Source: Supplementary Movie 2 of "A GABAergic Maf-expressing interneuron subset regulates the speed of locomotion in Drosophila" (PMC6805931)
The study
The authors study neurons of the Drosophila nerve cord that express the Maf transcription factor Traffic Jam (TJ). They silence or activate all of these neurons, or subsets of them, and record how freely moving larvae crawl and hold their bodies.

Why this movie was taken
It belongs to the first test of the whole TJ population. TJ-Gal4 drives UAS-shi-ts, a temperature-sensitive shibire that blocks synaptic transmission when warm, in all TJ neurons (nerve cord and a few in the brain). The larva is first instar (L1). The opening card reads "UAS-shi-ts, L1, 31°C", with no Gal4 named, so the movie probably begins with a control larva and shows the TJ-Gal4, UAS-shi-ts larva later; the caption names only the latter, so check the cards. 31°C is the silencing temperature. The last frame shows one bright larva on a dark background. No fluorescent marker is described. Frame interval, playback speed and scale are not given.

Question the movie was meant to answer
Does silencing all TJ neurons change how an L1 larva crawls, its body posture or its peristaltic waves, and if so, how?

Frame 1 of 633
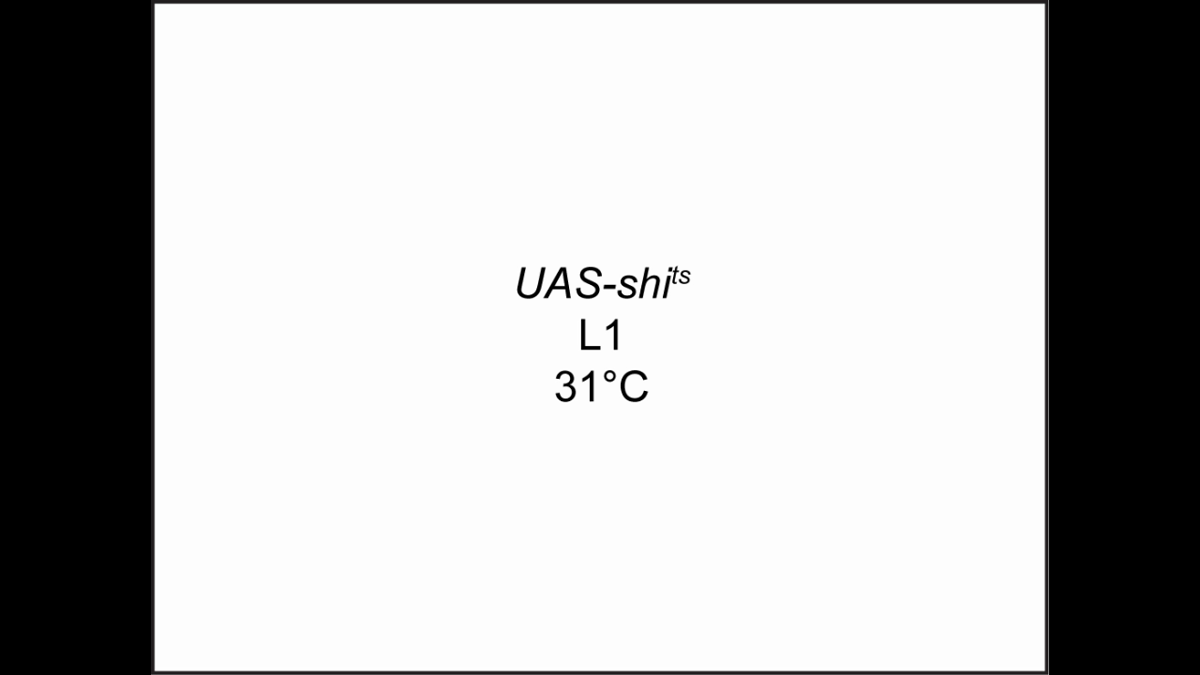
The Drosophila larva crawls by passing a wave of muscle contraction from segment to segment, tail to head when it moves forward. In each segment, motor neurons in the ventral nerve cord drive the body-wall muscles, which squeeze a fluid-filled body. Excitatory and inhibitory interneurons decide when each segment contracts, when it lets go and whether left and right act together, while proprioceptors in the body wall report each contraction back to the cord. Known work shows that this cord circuitry can generate waves without the brain, though sensory feedback speeds them up.

The experiment probes the neurons that express Traffic Jam. Shi-ts is a dynamin that fails when warm, so synapses expressing it cannot recycle vesicles and run out of transmitter within minutes, leaving the neurons alive but unable to signal. If TJ neurons shape wave timing or resting muscle tone, their loss should alter crawling or posture.

No larva is visible yet. The card names UAS-shi-ts, L1 and 31°C but no Gal4, so the first animal is probably a control in which the transgene stays essentially unexpressed and every synapse should work. It would show how heat alone affects crawling, the baseline for the silenced larva.

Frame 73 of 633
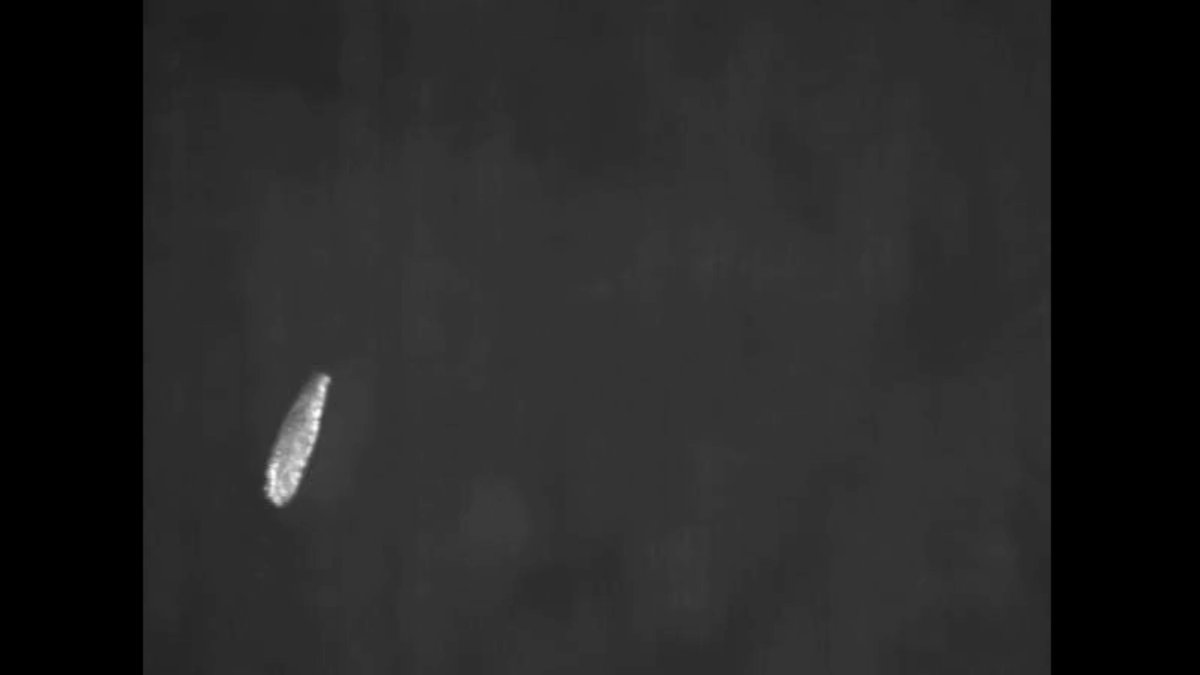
The presumed control larva holds its body almost straight at 31°C, which suggests that tone in the left and right body-wall muscles is roughly balanced. Known work shows that sustained, stronger contraction on one side bends the trunk, and that contraction of all segments together makes the animal short and stout. This larva shows neither, remaining slender and evenly outlined with only a slight curve. Its fluid-filled body cavity acts as a hydrostatic skeleton, so muscle tension around the pressurised fluid probably keeps the trunk extended.

The narrower end is probably the head, because the front segments of a larva taper, but only its direction of travel will settle this. No segment is clearly caught in contraction, and this first view of the animal cannot show whether a peristaltic wave is running or the larva is pausing. It gives a baseline for posture, not yet for crawling speed or wave timing.

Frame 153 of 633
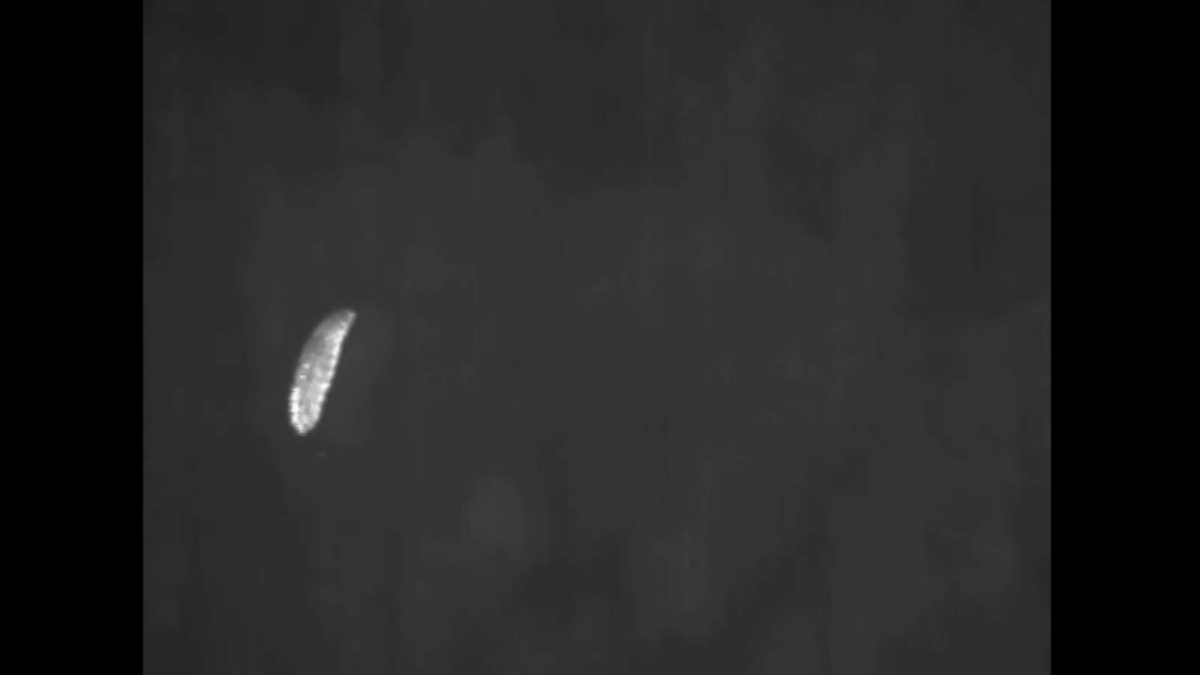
The control larva is crawling forward, so its segmental motor circuits work at 31°C. It advances about half a body length toward the narrower end, which confirms that end as the head. The contraction wave itself can be followed as a zone of forward-moving body wall: the tail pulls up, mid-body shifts about 10-12 frames later, and the head jumps about 22-24 frames after the tail. Two waves reach the head strongly and a third more weakly, and the tail pulls up three times.

In the first two strides the head jumps forward just as the tail pulls up for the next one, so one wave ends as another begins. Other work describes this as a piston-like phase in which head and tail move together (PMC9199175). It probably hands the rhythm straight to the next stride. The third head advance comes alone, with the tail following several frames later.

The trunk stays slender, and the late bend confined to the front is probably a small steering or exploratory movement rather than a loss of left-right balance.

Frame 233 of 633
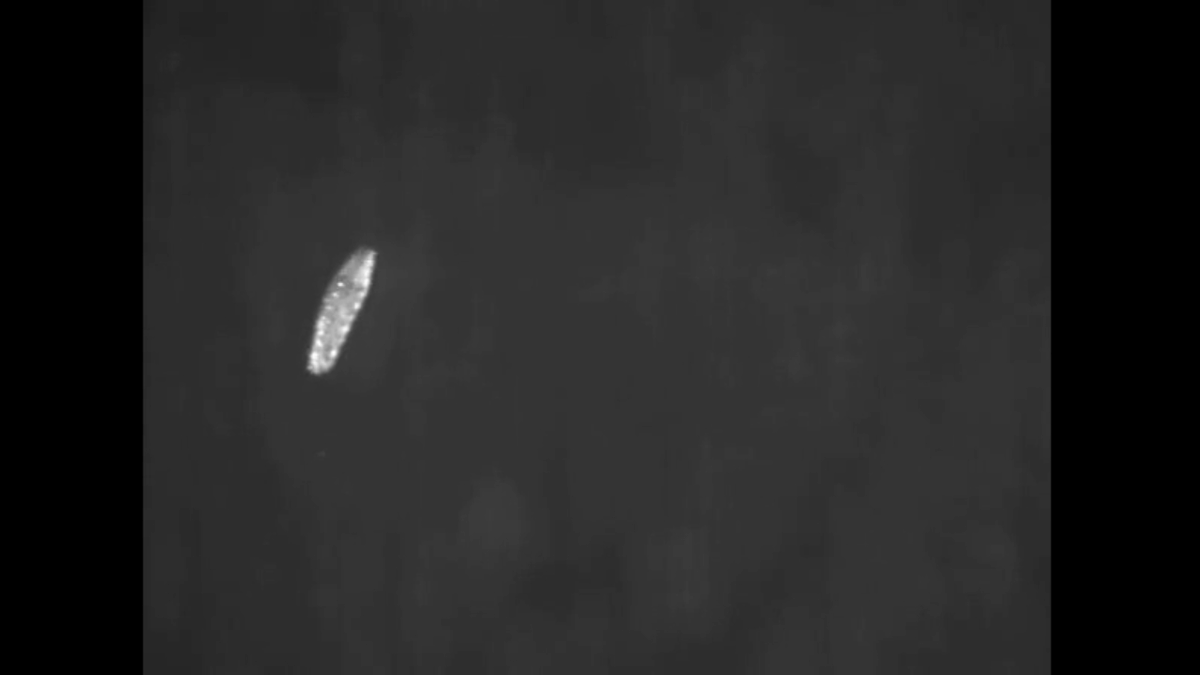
The control larva keeps crawling forward at about its earlier pace, gaining nearly another half body length, so 31°C is not visibly exhausting its motor circuits. Contraction waves keep travelling from tail to head, with strong tail pull-ups about 30 frames apart. Girth follows the wave: the front is broad and the head blunt as a wave arrives, just before the head's largest advance. The head then becomes pointed, and a few frames later the tail pulls up while the head holds or slips back slightly and the front widens again. This probably reflects front muscles contracting, then relaxing so that pressurised body fluid and gut push the head out.

Here the head lengthens the body before the tail follows, whereas in the previous interval's first strides both ends jumped together. The coupling between one wave's end and the next one's start is therefore loose even in a healthy larva.

The front bend eases early and leaves the heading almost unchanged, supporting a brief exploratory movement. Left and right muscles therefore seem to return readily to balanced tone, the baseline for the TJ-silenced larva.

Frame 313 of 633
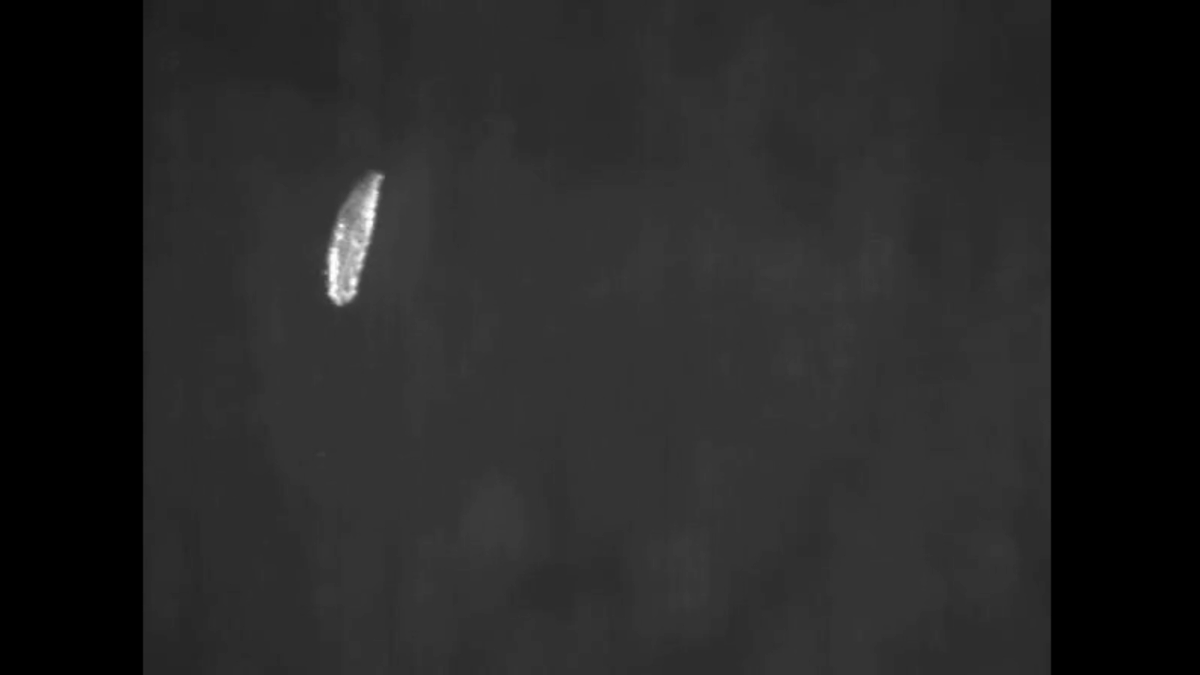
The control larva keeps its forward crawl going at 31°C and covers about half a body length, matching its earlier pace. Early on the head advances while the tail hardly moves, the tail then pulls up and shortens the body while the head holds or slips back slightly, and the head springs forward again. In the last two strides head and tail jump together, as the wave reaching the head coincides with the tail pull-up that starts the next.

Midway, the trunk shows a transverse fold and an indented flank at mid-body, with the segments behind it broad. The body wall there is moving forward just then, several frames after the tail moved and before the head does. A contraction wave is therefore passing, and its shortening longitudinal muscles probably buckle the cuticle.

The front swings about 20° at the first head advance, to the side opposite its earlier bend, and the trunk follows onto a heading about 10° different. This looks like mild steering by brief left-right asymmetry. That the control can bend either way and recover is part of its baseline.

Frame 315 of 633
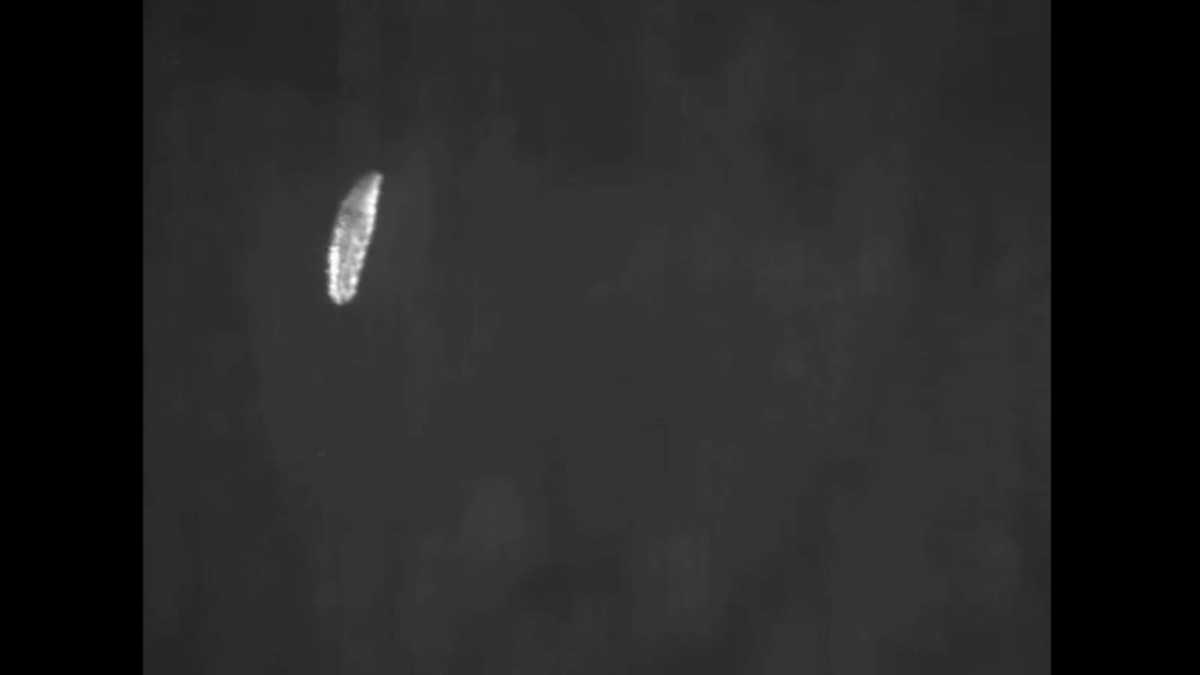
The control larva's head and tail stay almost in place over these two frames, but the trunk between them is not at rest. Body wall from mid-body toward the front is still creeping forward, and in the frames just before, the tail end and then mid-body moved in turn. A contraction wave is therefore on its way through the trunk and has not yet reached the head.

This is the part of the stride in which both ends hold still, probably anchored to the substrate, while segments between them shorten and lift forward in sequence. The stillness of the tips is thus a phase of crawling, not a pause or a sign that heat has tired the motor circuits. The larva keeps its length, taper and slight curve. The slender, extended posture persists, consistent with balanced muscle tone on the two sides, so the baseline for the TJ-silenced larva is unchanged.

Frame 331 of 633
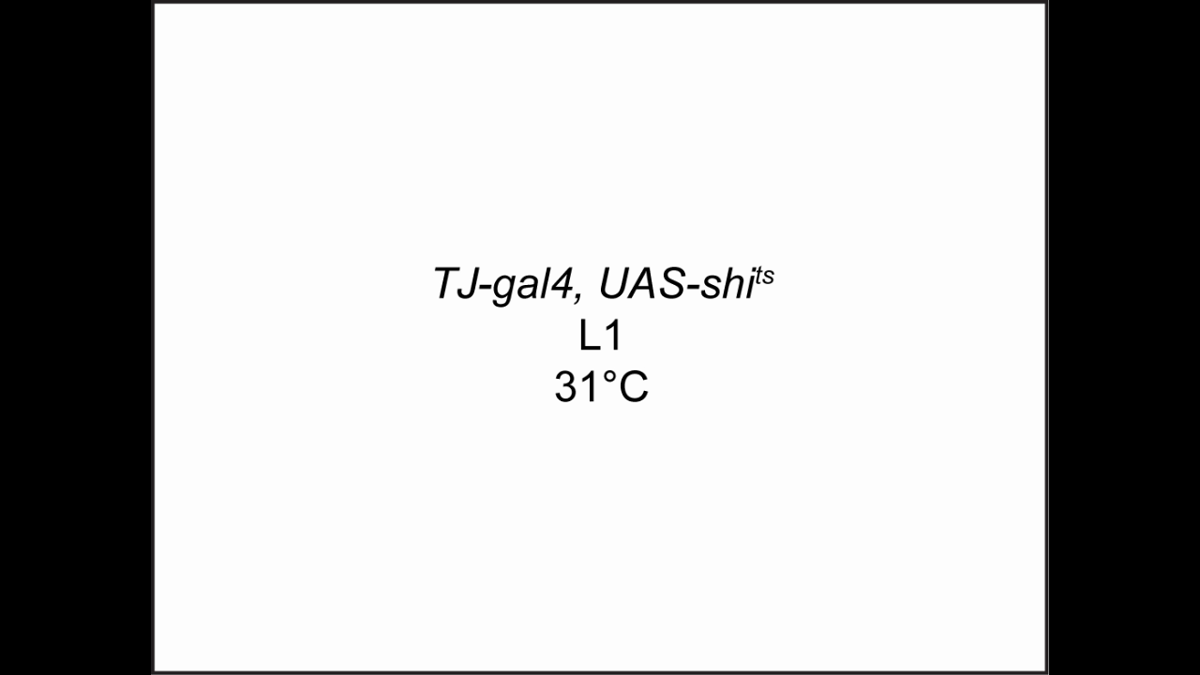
The experiment now turns to a larva whose TJ neurons should be unable to signal. The new card adds TJ-Gal4 to UAS-shi-ts at the same stage and temperature, which supports reading the first animal as the control without Gal4. Gal4 now drives the faulty dynamin in TJ neurons, and at 31°C their synapses should fail while other neurons, and the muscles themselves, are spared directly.

No larva is visible yet, so no effect can be read. The control advanced in strides with a slender, nearly straight trunk, so a marked departure from that could not easily be blamed on heat alone. If the TJ neurons mainly restrain motor neurons, contractions might last too long or overlap between segments, shortening or bending the body; if they mainly excite, waves might weaken or stall. With one animal per genotype, individual variation and Gal4 background remain possible contributors.

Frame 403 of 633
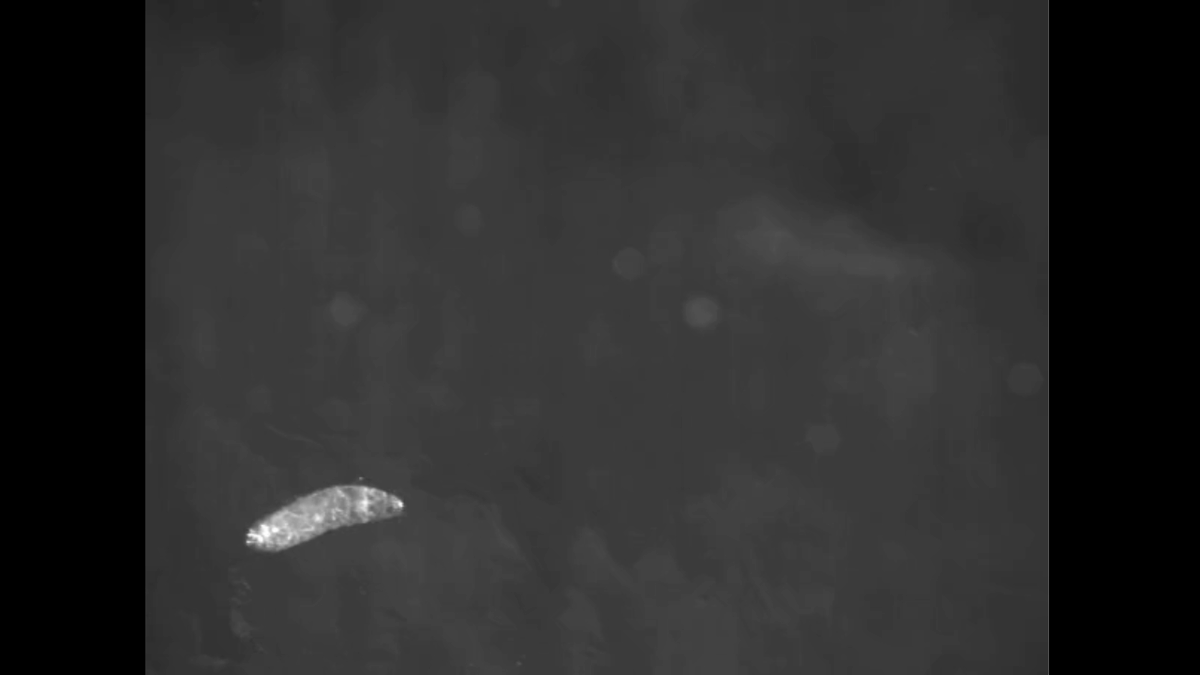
The larva with silenced TJ neurons holds its trunk in a shallow arc of roughly 20°, so muscles along the concave side are probably shorter than those opposite. Most of the curve lies in the front half. The control reached a similar angle, but only briefly and then straightened or swung the other way, so one view cannot show that this posture is abnormal. Relative to its length the body is no broader than the control's, so its muscles are not holding it generally short and stout.

The arc could mean that losing TJ output leaves muscle tone unbalanced or contraction lasting too long. An ordinary turn caught partway would look the same, and if the animal has rolled onto its side, the bend may be ventral or dorsal rather than left-right.

The more tapered end is probably the head, and the bright paired-looking spots at the blunter end may be the posterior spiracles. The body is not flaccid or tightly balled up, so its muscles still hold some tension. Whether peristaltic waves are running depends on whether the arc persists and whether tail and head advance in turn.

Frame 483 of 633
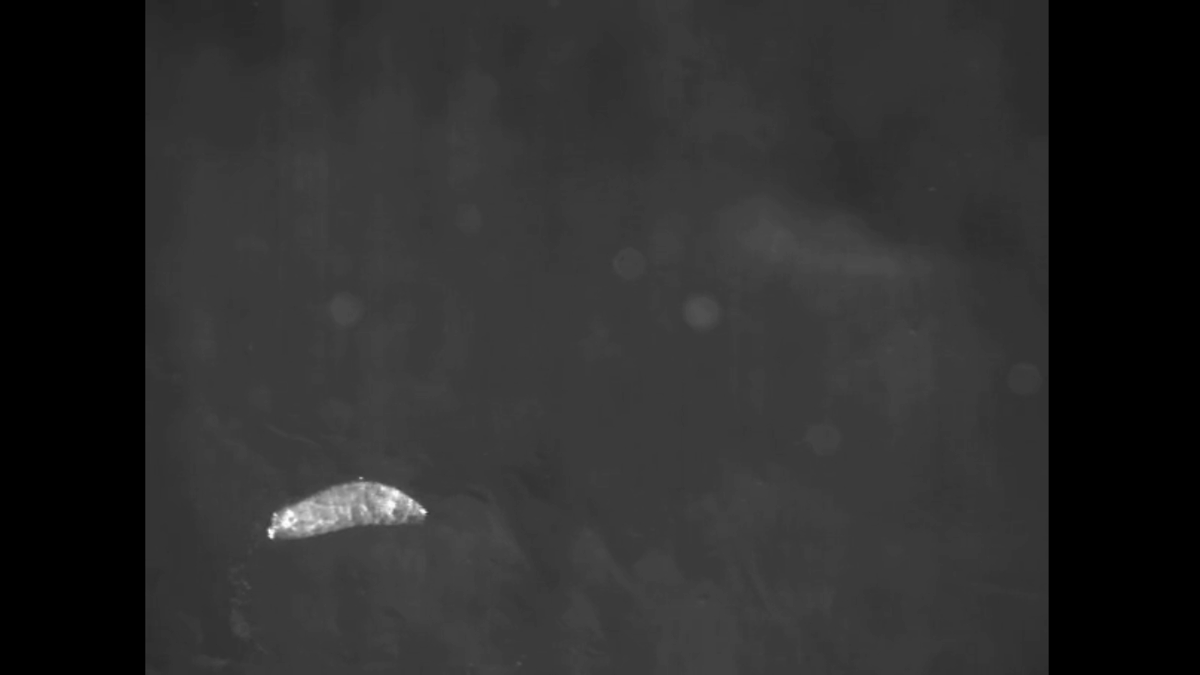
The larva with silenced TJ neurons still crawls forward, but slowly, gaining only about one-seventh of a body length over a span in which the control covered about half (if playback speed matches). The tail pulls up twice, about 26 frames apart, which is close to the control's cadence. Along the concave flank each pull-up is followed about 10 frames later by a forward shift at mid-body, and the head extends after it, which confirms the tapered end as the head. TJ output is therefore not needed to start tail-to-head waves.

What shrinks is the step. The body wall moves forward roughly half as far as in the control as each wave passes, and the second wave fades toward the front. Weak contractions, or front segments that release poorly, could both cause this.

The arc persists through these strides, unlike the control's brief bends. At the end it deepens toward the front as the head slips back while the tail stays planted and the body is still long. That deepening is therefore not part of a tail pull-up. Sustained uneven muscle tone fits, and so does the start of a turn toward the concave side; a ventral or dorsal bend in a rolled animal also remains possible.

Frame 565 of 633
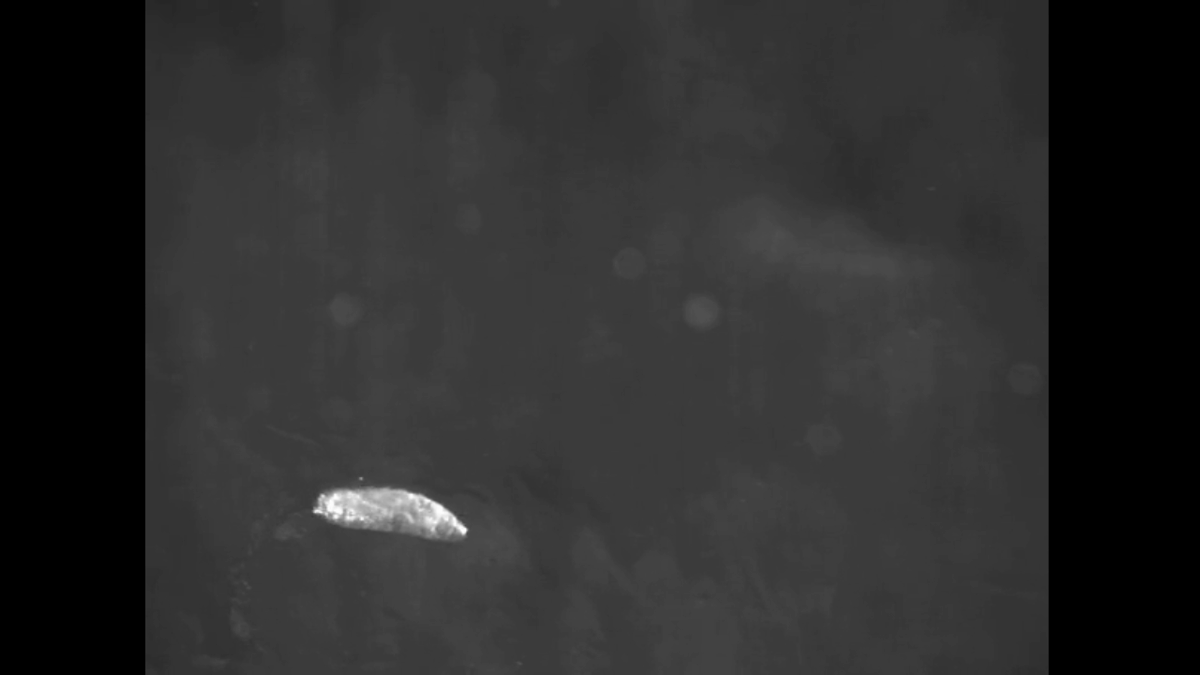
The larva with silenced TJ neurons first curls its front sharply toward the concave side while its tail stays planted and its body is still long. Only then does the tail pull up, shortening the body to its minimum while the curl is already easing, and the head extends. The trunk bend passes 50°, far beyond the control's largest, and falls back to about 15-25°. The heading swings some 10° toward the concave side during this manoeuvre and continues slowly that way. The order, bend first and stride second, is that of a larval turn, which in other work is a unilateral body bend followed by peristalsis (PMC10499525).

Two more strides follow, so the tail pulls up three times in all, and each pull-up is followed by a head advance about 16-26 frames later. Tail-to-head waves therefore keep recurring without TJ output, though their timing varies more than in the control. The net gain is about a quarter of a body length, still about half the control's if playback speed matches.

The curl need not come from over-contraction within each wave, because the later strides shorten the body without a comparable bend. TJ loss may exaggerate a turn or hold muscle tone uneven between strides; a ventral or dorsal bend in a rolled larva remains possible.

